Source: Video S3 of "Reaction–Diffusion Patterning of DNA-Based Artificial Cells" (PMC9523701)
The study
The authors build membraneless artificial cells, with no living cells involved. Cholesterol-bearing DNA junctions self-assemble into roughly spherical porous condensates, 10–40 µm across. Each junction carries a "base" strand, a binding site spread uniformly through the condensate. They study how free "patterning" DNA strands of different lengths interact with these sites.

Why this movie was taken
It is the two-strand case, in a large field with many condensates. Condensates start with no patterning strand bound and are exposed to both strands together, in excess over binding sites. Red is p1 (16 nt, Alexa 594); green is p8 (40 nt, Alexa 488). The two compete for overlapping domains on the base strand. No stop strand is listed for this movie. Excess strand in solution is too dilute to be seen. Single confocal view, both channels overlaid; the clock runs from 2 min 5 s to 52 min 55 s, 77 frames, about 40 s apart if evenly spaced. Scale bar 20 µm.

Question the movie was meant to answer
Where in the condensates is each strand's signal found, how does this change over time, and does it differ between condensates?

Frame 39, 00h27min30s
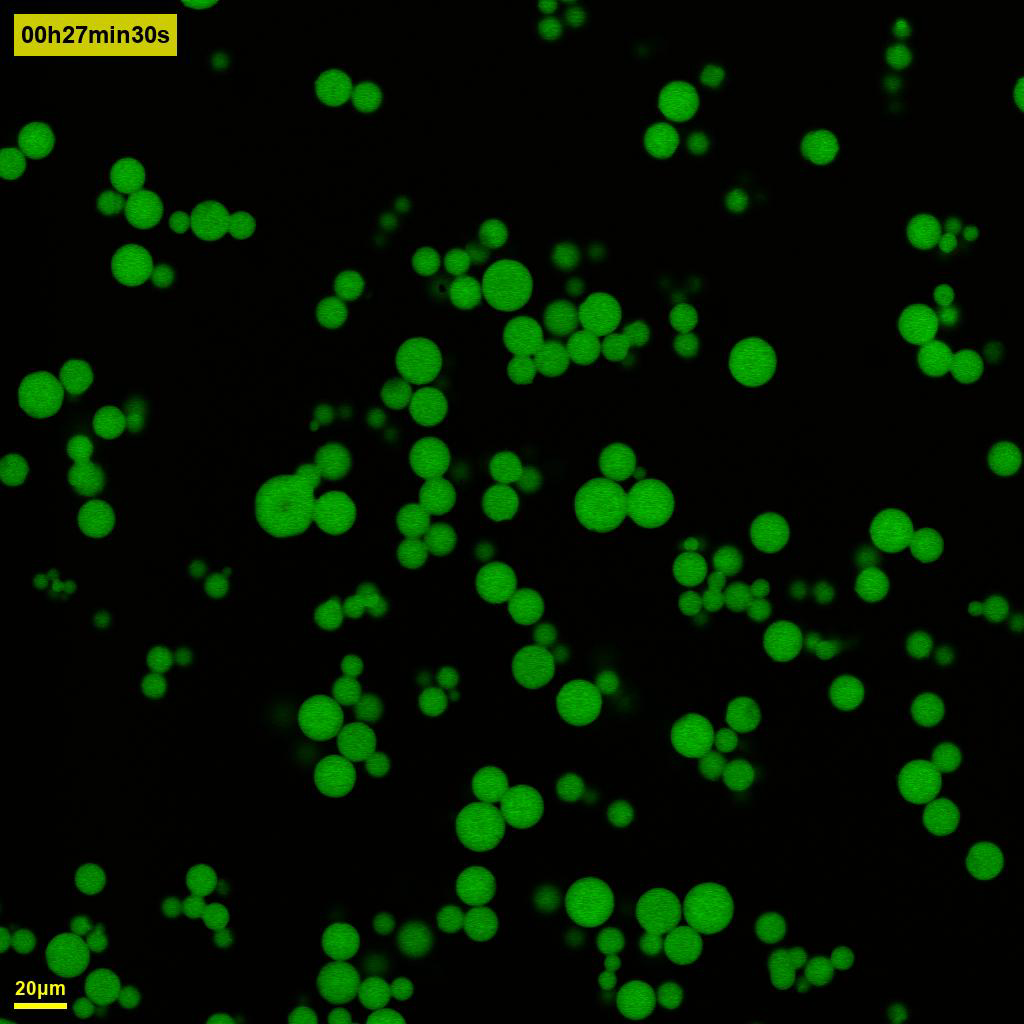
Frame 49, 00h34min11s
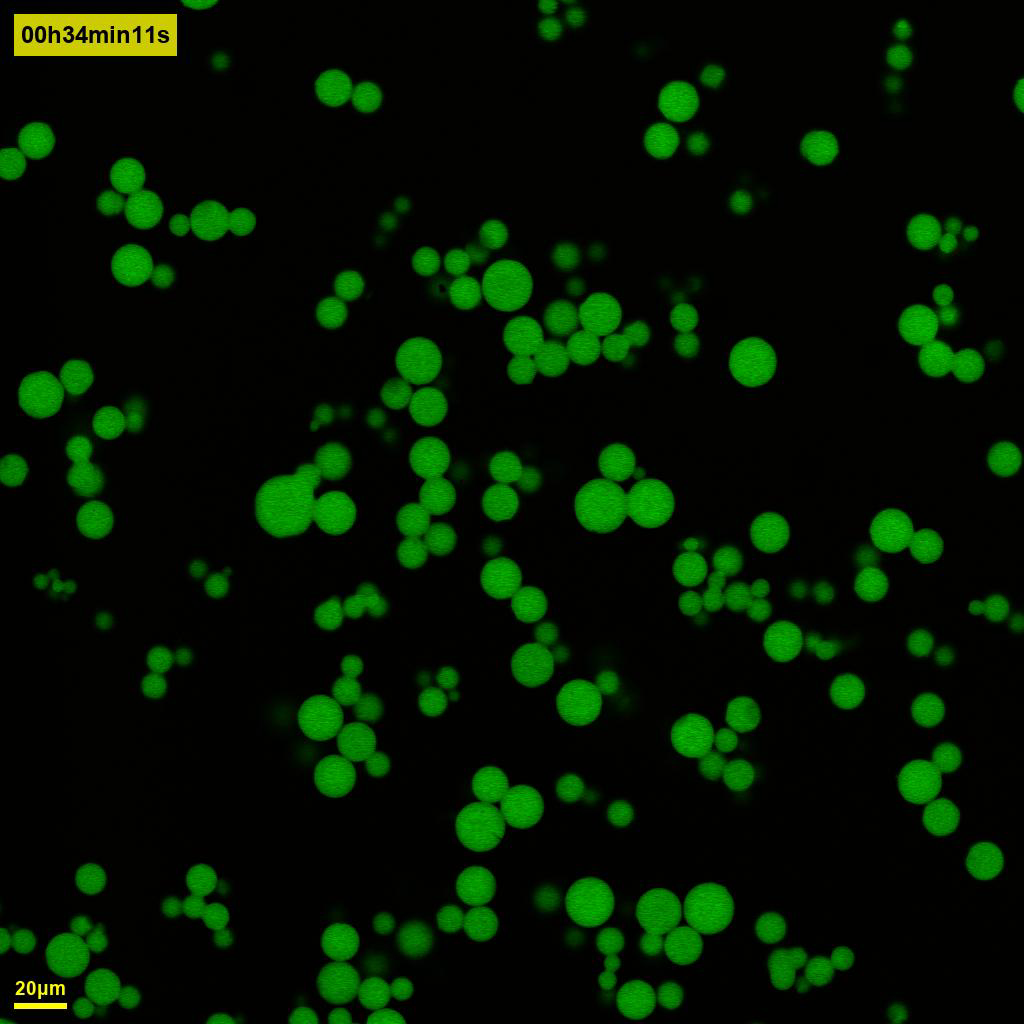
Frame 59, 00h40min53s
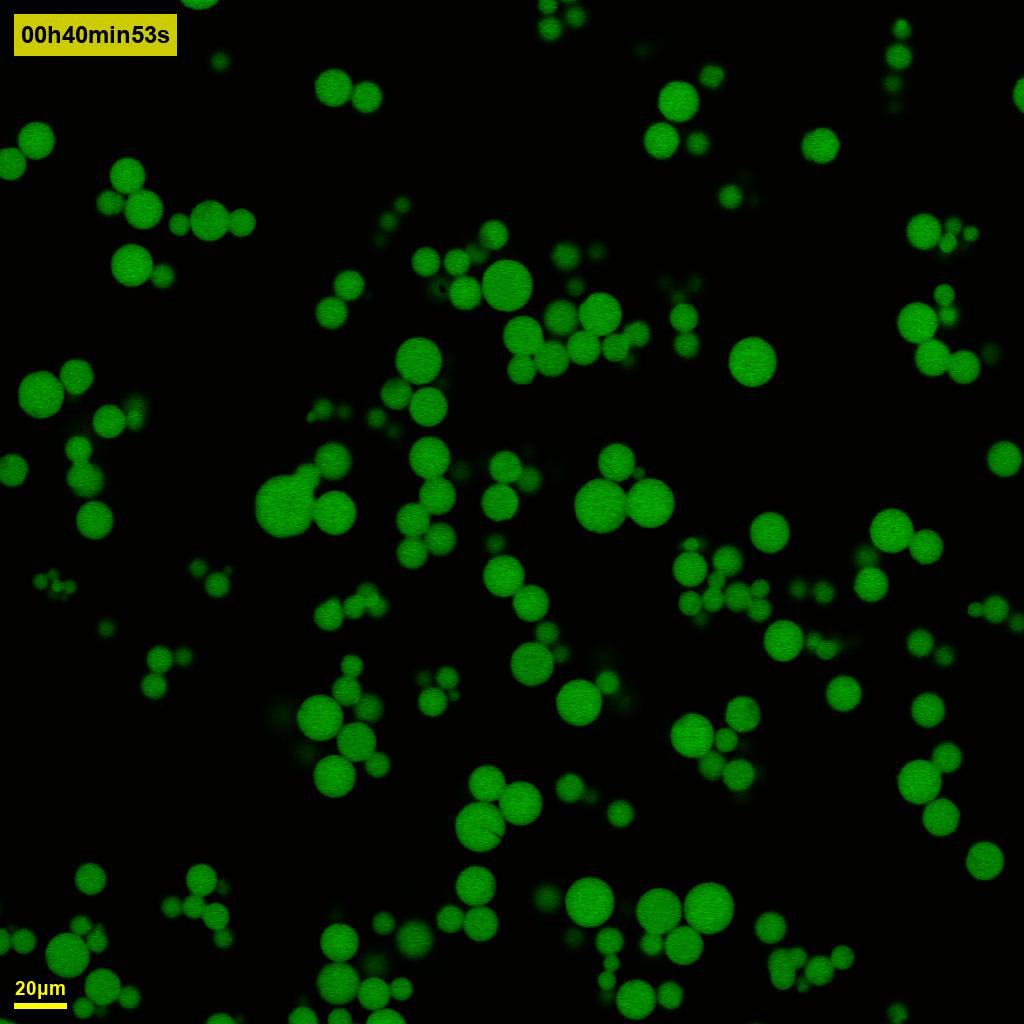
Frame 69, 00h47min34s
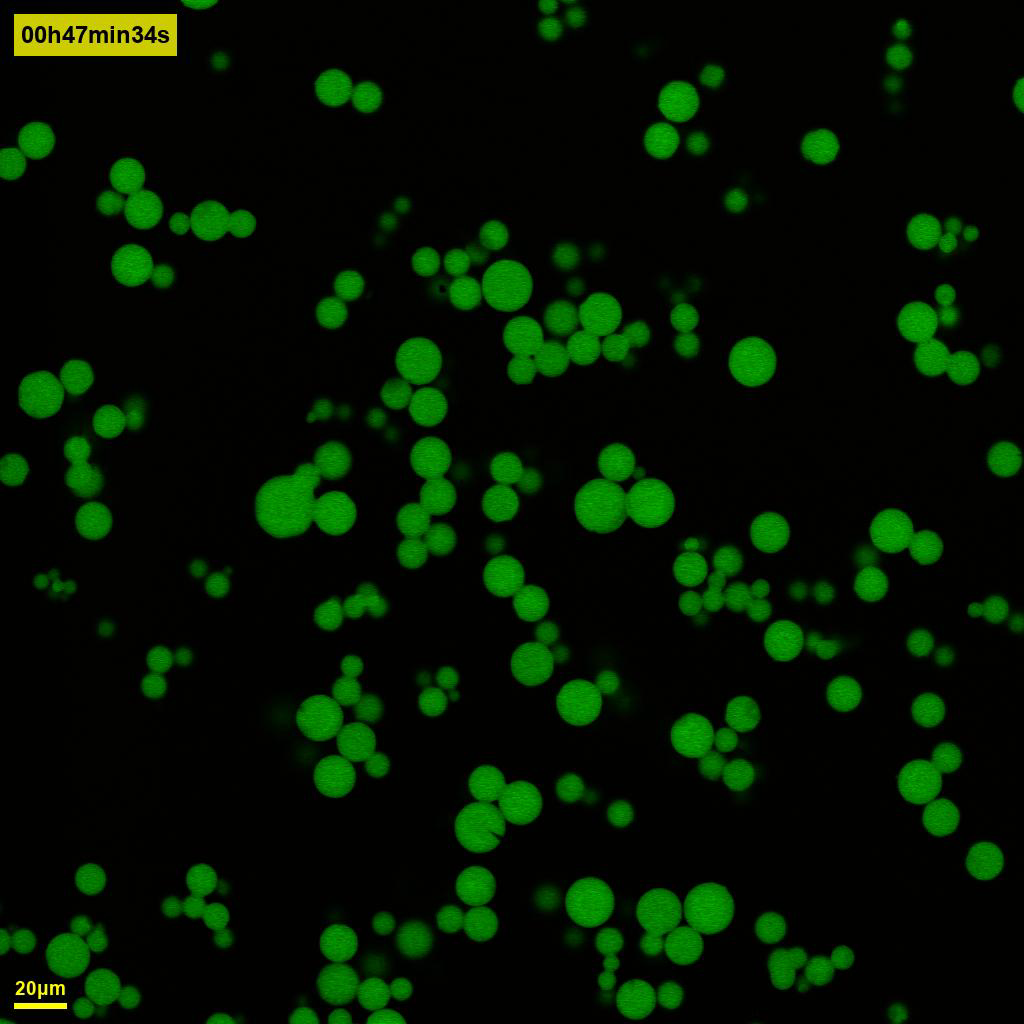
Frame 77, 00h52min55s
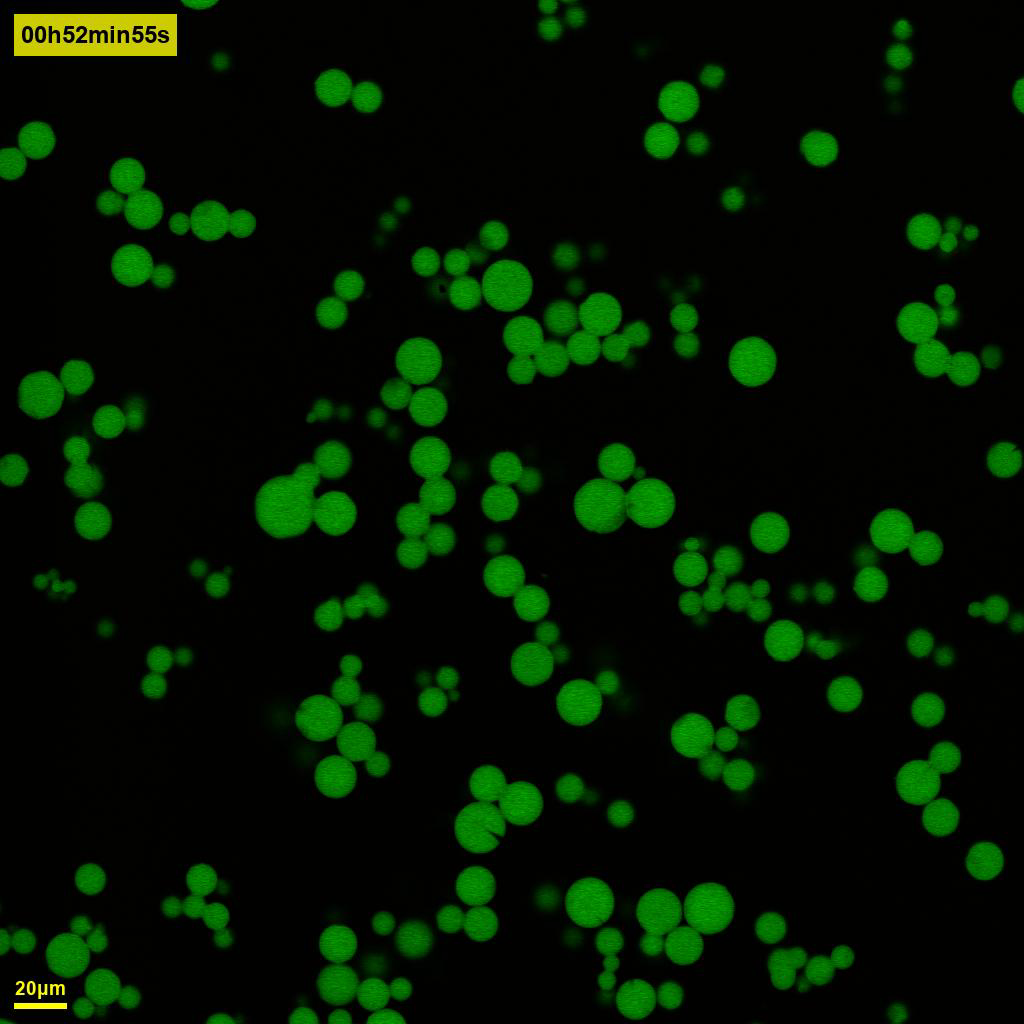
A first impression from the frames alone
A condensate cracks open after strand exchange has finished, and the crack widens without healing. Seen: a faint slit appears at about 29 min 30 s, darkens and lengthens by 38-41 min, and is an open wedge by about 45-48 min. It stays sharp-edged to the end. The condensate had looked intact through p1 loading and p8 takeover, and its p1 core had been round. Inference: the network behaves as a gel under stress rather than as a liquid that rounds up. Replacing 16-nt p1 with 40-nt p8 may add volume, charge or stiffness. The outside converts before the core, so differential swelling could store stress that is released later. Strain from the two attached partners, light damage, or rotation of an older flaw into the plane remain possible. Nothing in the background predicts fracture.

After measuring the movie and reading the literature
A DNA artificial cell cracks open
In one of 32 tracked DNA artificial cells, plus one more at the field edge, a slit opened in the surface after strand exchange had finished and had not healed when the movie ended, as expected of a solid rather than a liquid; what drives it was not tested.

Tests that decide the cause are missing: no strand-free, p1-only or dose-matched control and no z-stack is in the movies. The available test of sharp swelling during p8 takeover came out negative (radii 0.999-1.002).

The crack itself is real. The lower, largest member of the three-condensate group loads p1, is overtaken by p8, and is uniformly green by about 20-21 min. At frame 39 (27 min 30 s) a slit appears on free surface, contrast 0.154 against 0.061 in control sectors. It deepens to about 6 µm, opens to about 2.6 µm, and does not close by the last frame. Before that, the core front shows no deviation beyond scatter at the crack angle, though a small bias of constant sign leaves room for a weak flaw.

How common is it? One of 32 validly tracked large condensates has the wedge. One more, at the field edge and with no neighbour in view, notches from frame 66. One tracked condensate has a possible small notch in the last frame only. The late wedge recurs in none of the five other movies opened.

Related slits exist. In S5, 7 of 24 condensates have internal seams, all among the 8 largest. In the three followed closely, p8 runs ahead along the seam or the seam distorts the core. In S1 a notch present from the first frame fills and reopens. But S7, with equally large condensates swelling 4-5%, has none in 16, so size and swelling are not enough.

What follows? A slit that opens and does not round up points to a solid-like network. This is not new: the paper reports crystalline order and no internal diffusion of building blocks. The driver is untested. The population grows about 0.8% in radius while the crack opens, and the cracked body grows more, but an open slit inflates that fit. Light damage is about as likely: of the large views, slits not seen at the start occur in the two scanned most often. S1 shows p1 is not needed for a slit to open from an existing notch.

Figures 1e, 2b and S5, which show this two-strand experiment, show no crack; the averaged maps could hide one. I read about two thirds of the text. The nearest paper opened, PMC6571733, simulates cracks in swelling hydrogel beads. What remains new is a small one: two DNA condensates seen opening in real time. The authors' z-stacks could settle whether the slit was merely rotated into view.

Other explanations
1. Light damage or ageing (0.35). For: late onset; crop-mean green falls about 11%; z-stacks at every time point; of the large views, slits not seen at frame 1 occur only in the two scanned most often (main about 40 s, S5 about 38 s), not S7 (about 76 s) or S9 (about 360 s). Against: S4 at about 40 s has none (about 3 condensates); S5 seams guide p8 early; most condensates under the same scan stay intact. Laser power and stack depth per movie unknown; not testable here.
2. Old merger seam or grain boundary reopening (0.2 as sole cause). For: S5 seams at a pinch or as cap-like arcs; S1 notch; constant-sign front bias at the crack angle. Against: that bias is within scatter and the outline is round.
3. Older slit brought into plane by rotation or focus drift (0.07). For: one plane only; the group shifts near f60. Against: growth begins at f39 at near-constant angle; second case. A z-stack would decide it.
4. Pull from attached partners (0.05 as necessary cause). Against: the second case has no neighbour in view, though it lies at the frame edge, so a partner outside the view or plane is possible.
5. Display or compression artefact (below 0.01): monotonic over 38 frames with flat controls.

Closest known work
PMC6571733 (opened, passages), nearest in kind: finite-element simulation of hydrogel beads with a stiffer crosslinked shell; states that swelling creates a stress field in which cracks are generated and develop. Same: crack in a gel sphere with stress from swelling. Differs: simulated polymer gel, a crack that is put in or nucleates while swelling; no DNA, strand exchange or late onset.
PMC9523701 (source, opened, two thirds read): same condensates, crystalline order, no internal diffusion; no crack.
PMC7912653 and PMC6138645 (abstract openings only): strand displacement swells or shrinks DNA gels; no cracking mentioned there.
PMC11525953 (abstract opening only): fracture of a colloidal monolayer under dilation.
Left as new: real-time opening of a surface crack in 2 DNA condensates, and seams in 7 of 24 condensates of another movie. Three searches only, limited to open papers.

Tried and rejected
- Sharp swelling during p8 takeover: not found.
- Large size or swelling as sufficient: rejected by S7, 0 of 16. S5 alone suggested size dependence.
- Partner pull as necessary: weakened by the edge case.
- Strong earlier flaw at the crack angle: no clear front distortion; such distortion is obvious in S5 and S1.
- Notch detector: finds the main crack (0.858) but misses most S5 internal seams and gives false hits at contacts and in shelled S9, so it cannot show absence. S5 and S7 counts are by eye on contrast-stretched crops at one late frame each; S9 and S4 from a few frames.
- My earlier statement that the fitted radius is steady is narrowed: it rises about 2.5-3.9% after cracking, depending on the fit.
- S1 radii failed at first; segmentation gives mixed results: 3 of 6 grow (2-10%), 3 of 6 shrink (about 3-9%), partly focus and bleaching.
- Early radii (before about f8) are biased by the thin rim and not used.
- First crop was centred on a neighbour; used only for bleaching.

